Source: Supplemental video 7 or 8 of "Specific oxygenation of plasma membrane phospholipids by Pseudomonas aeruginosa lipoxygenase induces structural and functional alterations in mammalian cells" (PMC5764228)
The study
P. aeruginosa secretes a lipoxygenase (PA-LOX), an enzyme that adds oxygen to polyunsaturated fatty acids. The authors incubate purified recombinant PA-LOX with human red blood cells and with A549 cells, a cultured human lung epithelial line, and test what it does to their membrane lipids and to the cells.

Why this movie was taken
It is one of eight live recordings of A549 cells, four without enzyme and four with it. The cells were grown to pre-confluence in an 8-well glass-bottom slide; PA-LOX (250 µg/ml, 200 µl volume) was added after the initial image. Single panel, one randomly chosen spot, transmitted-light DIC (20× objective, 488 nm laser), greyscale; no fluorescent marker is described. Images every 5 min for the first hour, then every 15 min, about 16 h in total, so frame spacing is not uniform. No clock or scale bar is visible in the frames supplied.

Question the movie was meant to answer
What do the shape, integrity and behaviour of A549 cells look like over 16 h with PA-LOX, for comparison with untreated wells?

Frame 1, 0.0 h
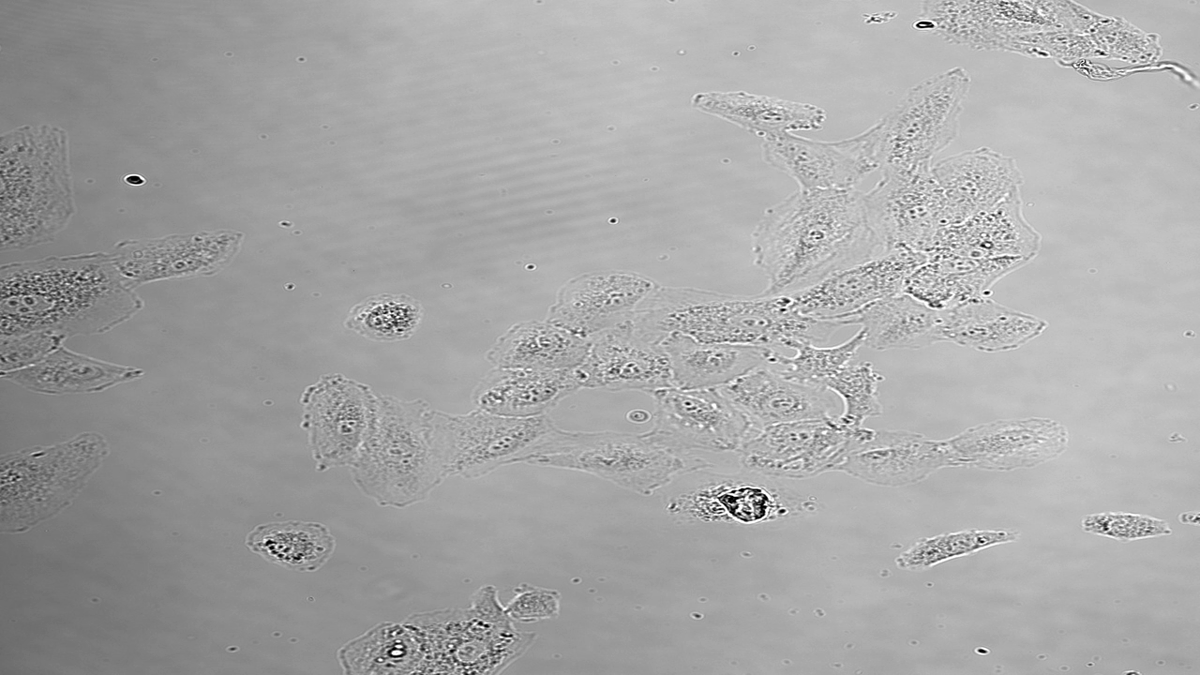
A549 cells, a line derived from a human lung carcinoma, grow as adherent epithelial sheets. Actin-driven protrusions spread each cell, adhesions anchor it to the glass and its neighbours, and a phospholipid plasma membrane holds ion gradients and volume steady. PA-LOX targets that membrane's chemistry: it oxygenates polyunsaturated fatty acids to hydroperoxides, and in infected tissue it is known to do so on phospholipids, making hydroperoxy-arachidonoyl-phosphatidylethanolamine (PMC8876480). Cells normally reduce such hydroperoxides with glutathione peroxidase 4 (GPX4). The experiment asks whether enzyme supplied from outside outruns that defence enough to change cell shape, integrity or behaviour.

This image precedes enzyme addition, so it is the baseline. Most cells look intact and well attached: they are flat, with thin spread margins, visible nuclei and nucleoli, and granular cytoplasm that probably includes lipid droplets and other vesicles. They form a loose, branching island with an uncovered gap inside it, beside smaller groups and single cells, so there is free surface to migrate or grow into. Two cells in the island have concave, drawn-in edges, as if under tension between adhesions. A few isolated cells are compact and coarsely granular; each still has a thin attached rim, so they may simply be poorly spread rather than damaged. One site below the island carries a dense, dark, highly refractile mass, probably a dying cell or its remains. The mass predates PA-LOX and cannot be blamed on it.

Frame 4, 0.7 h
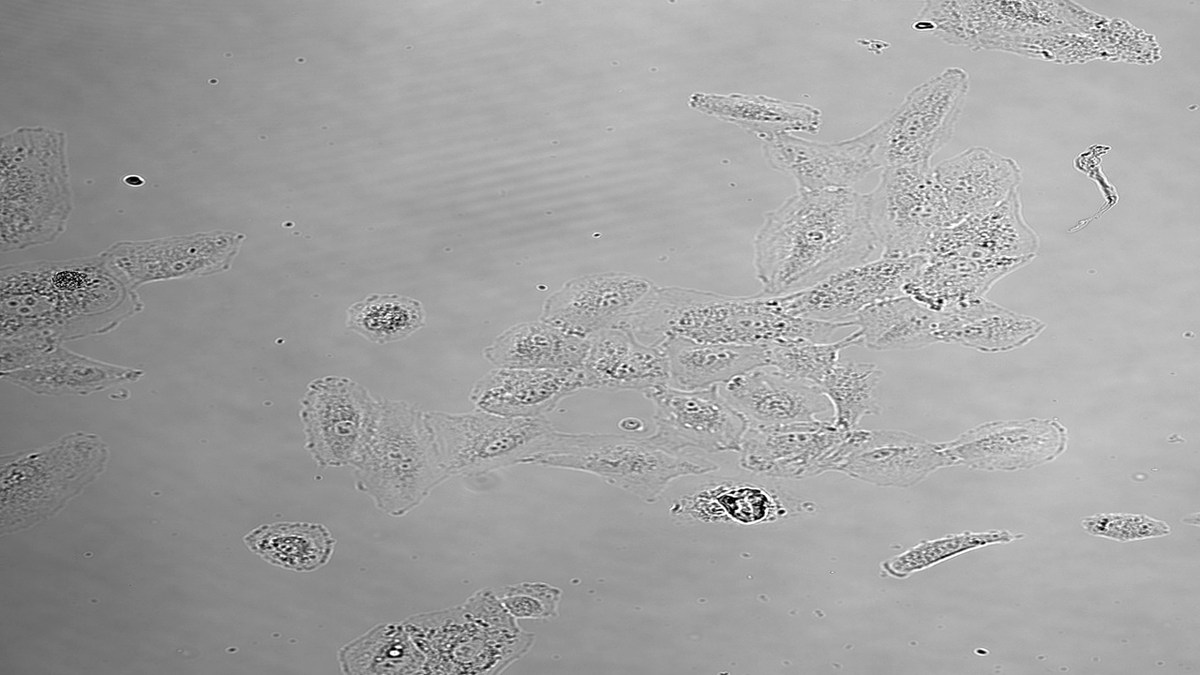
Within the first few frames after PA-LOX addition, the attached A549 cells keep their volume and anchorage and still remodel their edges. Images come about every 5 min here, so the true exposure is nearer 15 min than the evenly spread 0.7 h label. The two drawn-in cells in the island flatten and widen, partly filling their concave borders. The slender cell below pushes a broad, thick-rimmed front from one end, and the small cell beside the bottom cluster spreads against its neighbour. Such quick movements need working actin and adhesions, so ATP supply and membrane integrity are probably adequate. No widespread blebbing, swelling or rounding appears. Lipid hydroperoxides could already be forming, since DIC does not report membrane chemistry; repair may be keeping pace, or damage may take longer to show.

The ribbon-like body that lay against the upper group has come free, and it turns and bends in the open space, more like a loose cell remnant than a crawling cell. A dark granular sphere enters from outside the field and comes to overlie a flat cell at the left, probably a detached cell or debris. Neither shows an enzyme effect by itself.

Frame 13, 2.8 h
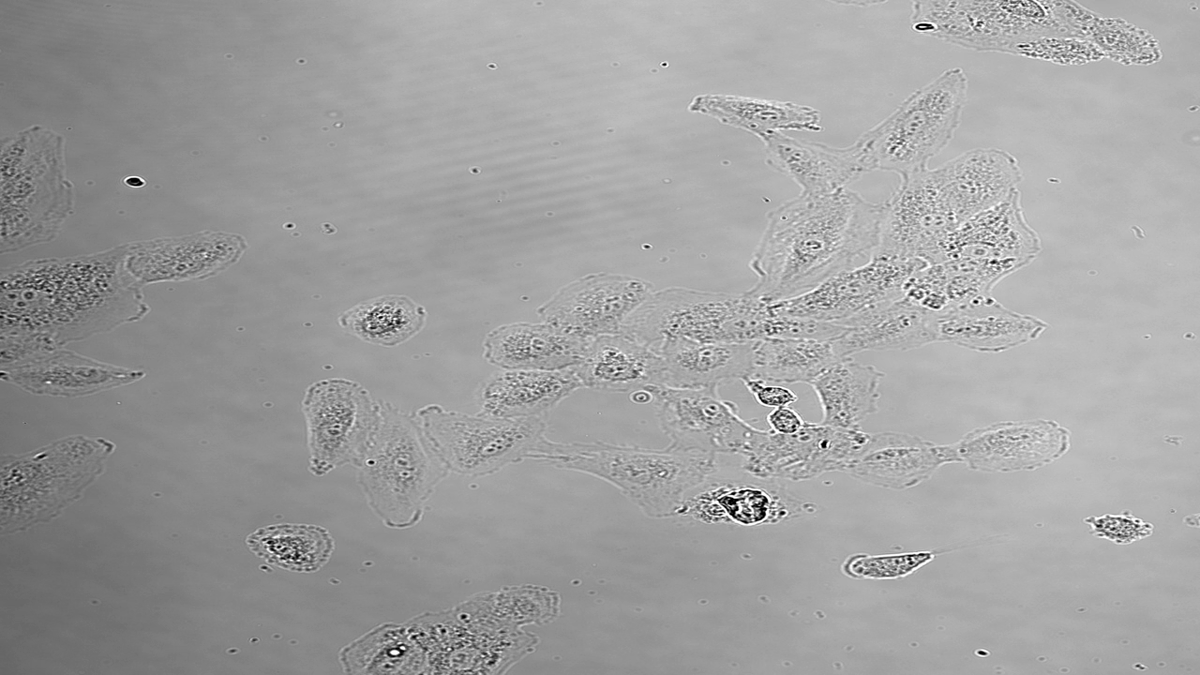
One A549 cell in the island very probably divides, so at least this cell can complete the cell cycle under PA-LOX. It is still flat at the 1.4 h label, pulls its margins in by 1.6 h, becomes a tethered oval by 2.6 h, and by 2.8 h two similar compact bodies lie side by side in its place. At 5 min per frame, that is about 25 min from first contraction to separation, a normal pace for rounding and cleavage, and it falls about an hour into the exposure. Mitotic cells loosen adhesions and stiffen their cortex before cytokinesis, which would explain the gaps opening against its neighbours. Chromosomes are not resolved, so a dying cell splitting in two remains possible; respreading would confirm daughters.

The slender cell below the island crawls toward its broad front while its rear narrows into a long tail, so front–rear polarity and contractility work. The small spindle cell nearby instead shrinks and becomes spiky, which could be stress or ordinary retraction.

The dark sphere carries a clear membrane balloon and drifts out of view, supporting a detached dying cell; its origin outside the field leaves the cause open. Most other cells stay spread, without widespread lysis.

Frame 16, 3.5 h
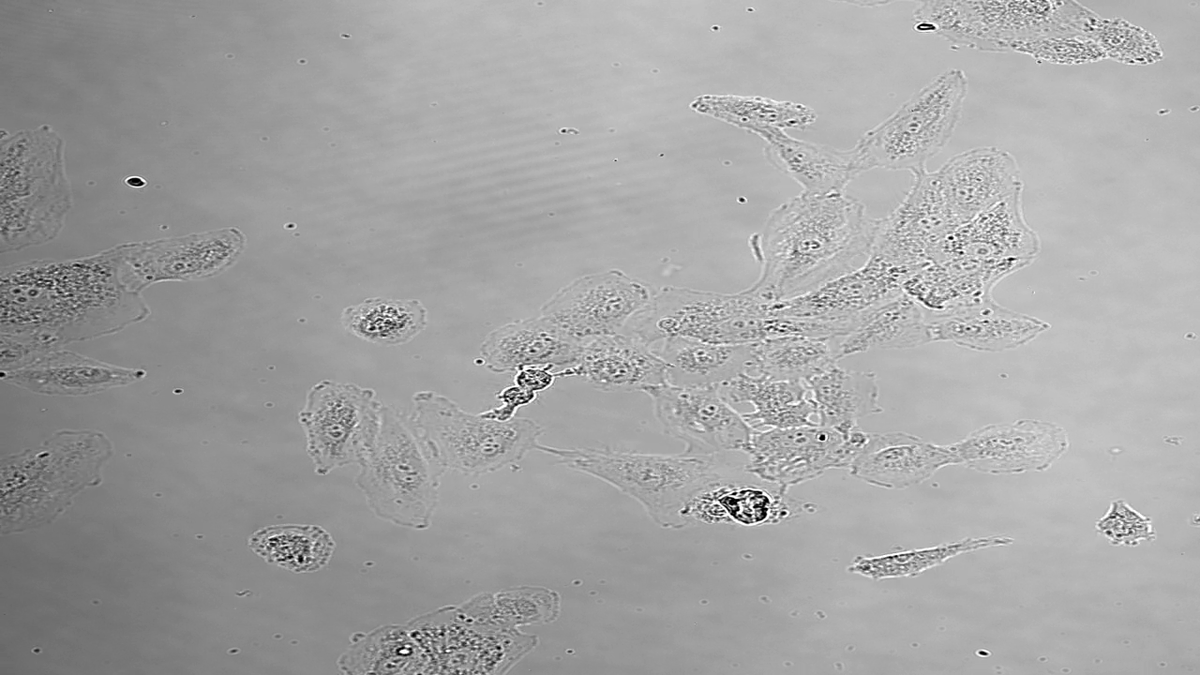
The two compact bodies in the island respread, which strongly supports their being daughters of a division completed under PA-LOX. One begins to flatten by 3.0 h while its sister is still compact, both are thin by 3.2 h, and by 3.5 h they are granular cells reaching back to their neighbours, with only small gaps left. Dying fragments would not be expected to rebuild adhesions like this.

A second A549 cell, on the island's left side, probably follows. It is flat at 2.8 h, draws in by 3.0 h, rounds by 3.2 h, and by 3.5 h forms two knobs with a short tail still touching neighbours. That pace fits mitosis, but fragmentation remains possible until these bodies respread.

The slender cell loses its broad front and thin tail by 3.0 h, then extends a long process on its former tail side, so it probably repolarizes by moving actin assembly to the opposite end. The shrunken spindle cell broadens into a polygon with small knobs, so its contraction was reversible. Most other cells stay spread, with no sign of general membrane failure.

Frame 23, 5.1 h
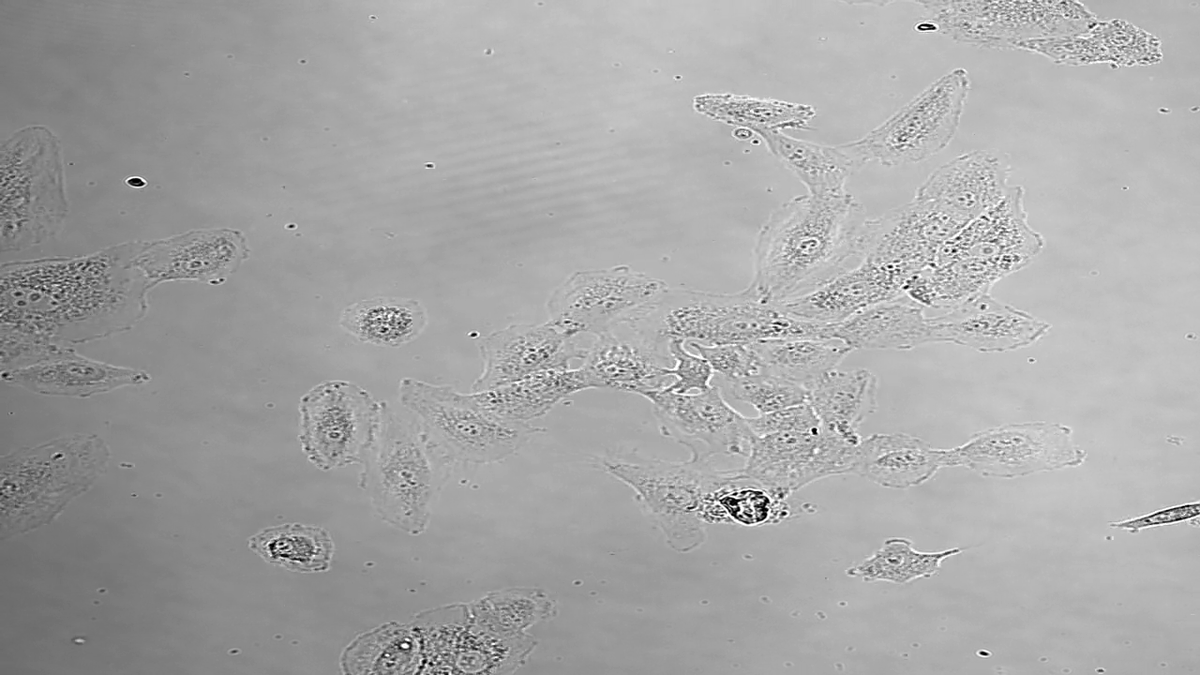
A549 cells keep dividing under PA-LOX. The two knobs on the island's left side flatten by 3.7 h and settle into the granular band of cells along the island's edge by 4–5 h, which strongly supports their being daughters. In the island's centre, a third cell draws in its margins by 4.2 h, forms two smooth round bodies by 4.6 h, and begins respreading by 4.9 h. This speed and symmetry fit cytokinesis followed by renewed adhesion, although one likely daughter is still small and spiky at 5.1 h. The daughters of the first division have largely closed the gaps around them.

Motility also persists, and it reshapes the island's left side. The flat cell just below the new daughters, recognizable by its row of nucleoli, stretches toward the neighbouring pair and narrows into a bridge. On its other side, the cell beside the dark mass withdraws its long arm from it, probably by contraction and adhesion release, so the central gap opens outward. The former polygonal spindle cell elongates and crawls toward the field edge, while the slender cell shortens its long process and broadens, probably losing polarity again.

Membrane oxidation, if present, has not visibly stopped these processes; whether it slows proliferation cannot be judged from one field.

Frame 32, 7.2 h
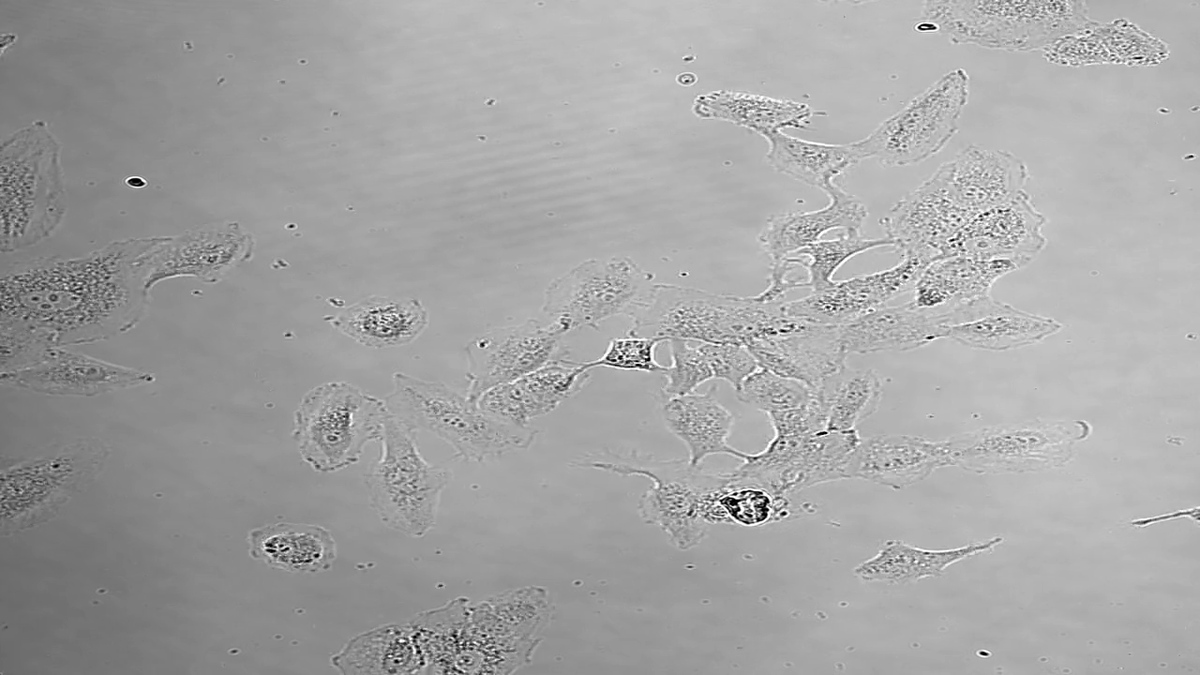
A fourth A549 cell divides under PA-LOX. The large, flat cell joining the upper group to the island stays spread until 6.0 h. By 6.5 h its body has contracted, leaving thin retraction fibres tethered to its neighbours. Two compact bodies appear by 7.0 h and are already flattening and rebuilding contacts by 7.2 h, which strongly supports daughters rather than fragments. Retained fibres are known in other cells to preserve old adhesion sites and guide respreading.

The small, spiky body from the third division spreads by 5.6–5.8 h, strengthening its reading as a daughter. Nearby, a granular cell on the island's arch draws in by 7.0 h and is compact and tethered by 7.2 h. It probably enters mitosis, though stress contraction remains possible.

The island's central gap widens as bordering cells retract, and the cell beside the dark mass narrows to a branched process. Contractility, mitotic rounding or early adhesion weakening could explain this; most cells remain spread, without general lysis.

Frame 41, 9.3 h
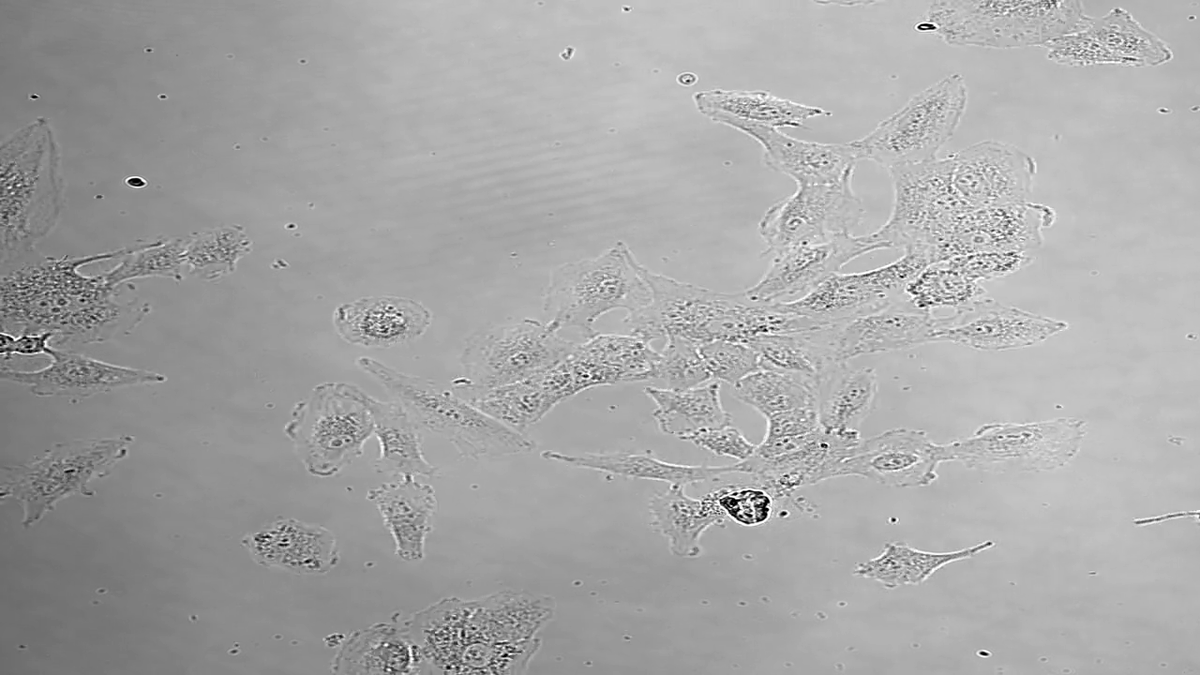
A burst of A549 divisions runs through this interval, so spindle function, cytokinesis and renewed adhesion still work after hours in PA-LOX. The compact cell on the arch splits by 7.4 h and its daughters respread by 8.3 h, confirming mitosis rather than stress contraction. The cell in the island's gap, one in the lower-left group and a granular one in the upper-right cluster follow by about 8.1 h; the arm cell at the left splits by 8.8 h. All five pairs are flattening or flat by 9.3 h. At the left field edge, another cell contracts to a dark, tethered body at 7.4–7.9 h and spreads again by 8.1–8.8 h; its full body lies outside the field, so division there is only probable.

The cell beside the dark mass very probably divides too, leaving one elongated and one broader daughter, so mitotic rounding better explains its earlier narrowing than weakened adhesion. Several pairs separate along the axis of their tethers; in other cells, retraction fibres are proposed to orient the spindle and guide respreading (PMC7614879).

Clustering could reflect partial cell-cycle synchrony or chance; an untreated well of the same set also divides in a cluster, so the burst alone does not point to the enzyme. Small compact bodies at the left edge at 9.3 h may be another division. General lysis remains absent.

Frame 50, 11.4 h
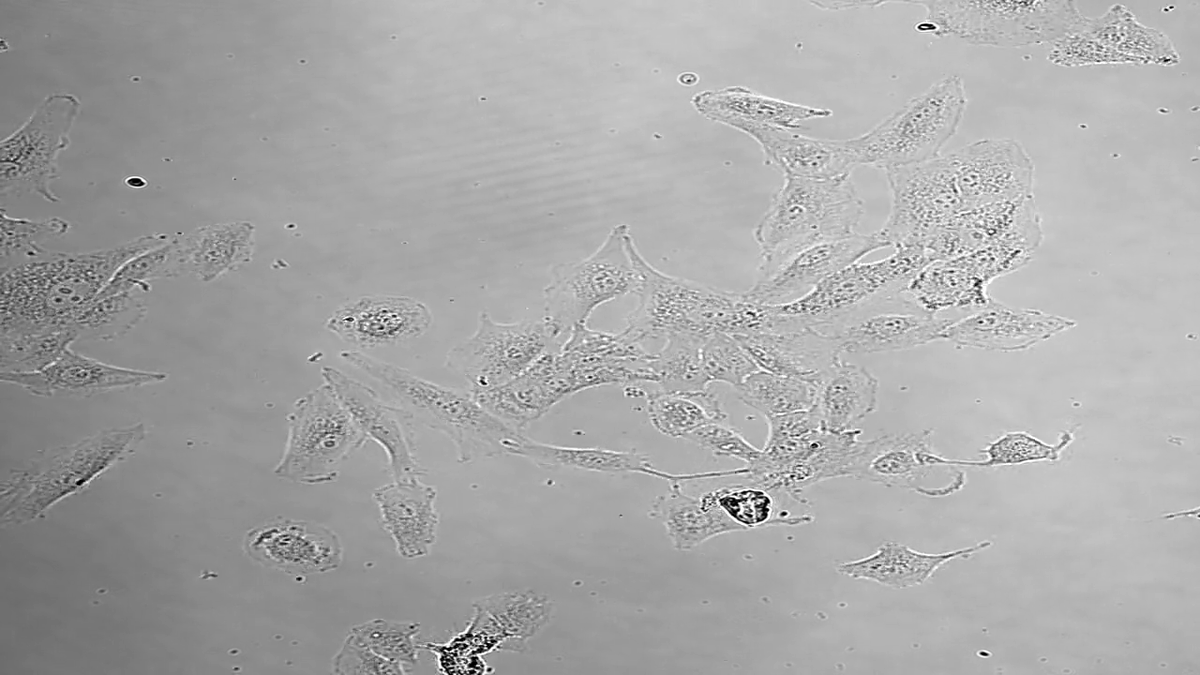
A549 cells keep dividing after about 10 h under PA-LOX. The compact bodies at the left edge flatten into the neighbouring group by 10.0 h, supporting division there. Higher on the same edge, a broad cell contracts into a dark, tethered body at 10.2–10.4 h; by 10.7–10.9 h it spreads again with a second, smaller piece below it, so it probably divides partly outside the field. In the bottom cluster, the left cell rounds by 9.8–10.0 h and becomes two thin, granular cells with a border between them by 10.7 h, very probably daughters. Its large neighbour then contracts by 11.1 h and becomes a dense, irregular, lobed body by 11.4 h. Mitosis fits that sequence, but its rough outline leaves death open until it respreads.

The cell at the island's right tip draws in abruptly after 11.1 h, keeping a thin tether to its neighbour. Mitotic entry, ordinary retraction or stress could be the trigger. The neighbour at once pushes a thin, curved rim into the freed space. This is probably a new lamella, as expected when a crowded edge is released.

The elongated daughter near the dark mass crawls leftward, drawing its rear into a long tail, so polarity and contractility persist. Most cells remain spread, without general lysis, so any membrane oxidation is still not visibly lethal here.

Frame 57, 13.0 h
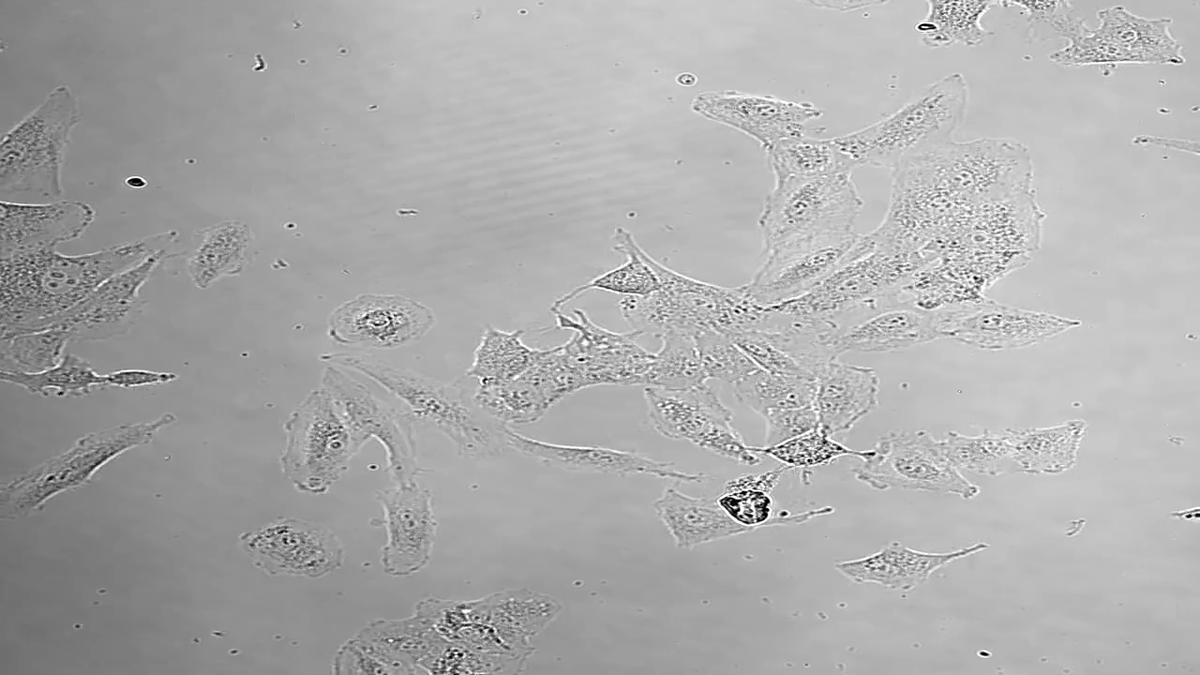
A549 cells still complete division after 11 h or more in PA-LOX, and the two contractions left open at 11.4 h now read as mitosis. The island's right-tip cell becomes a smooth oval by 11.6 h, splits into two round bodies by 11.8 h, and its daughters are flat and touching their neighbour by 12.5 h. Meanwhile the neighbour's thin, curved rim fills out into a pointed lamella beneath them, so it gains ground while the dividing cell is rounded. The lobed body in the bottom cluster separates by 11.6 h and flattens by 12.1 h, so death no longer fits.

A spindle-shaped cell in the left group forms two bodies by 12.5 h and begins respreading by 12.8 h; a cell at the upper-right edge contracts by 12.3–12.5 h and is in two separate, respreading parts by 13.0 h, very probably daughters. Two island cells, one at its upper peak and one above the dark mass, draw in by 12.8 h and stay compact but tethered, probably entering mitosis, though stress contraction is possible. The cell at the island's left tip begins to draw in at 13.0 h.

The crawling cell shortens its long tail, consistent with rear adhesions releasing. General lysis remains absent; subtler effects on membrane chemistry or division rate cannot be judged here.

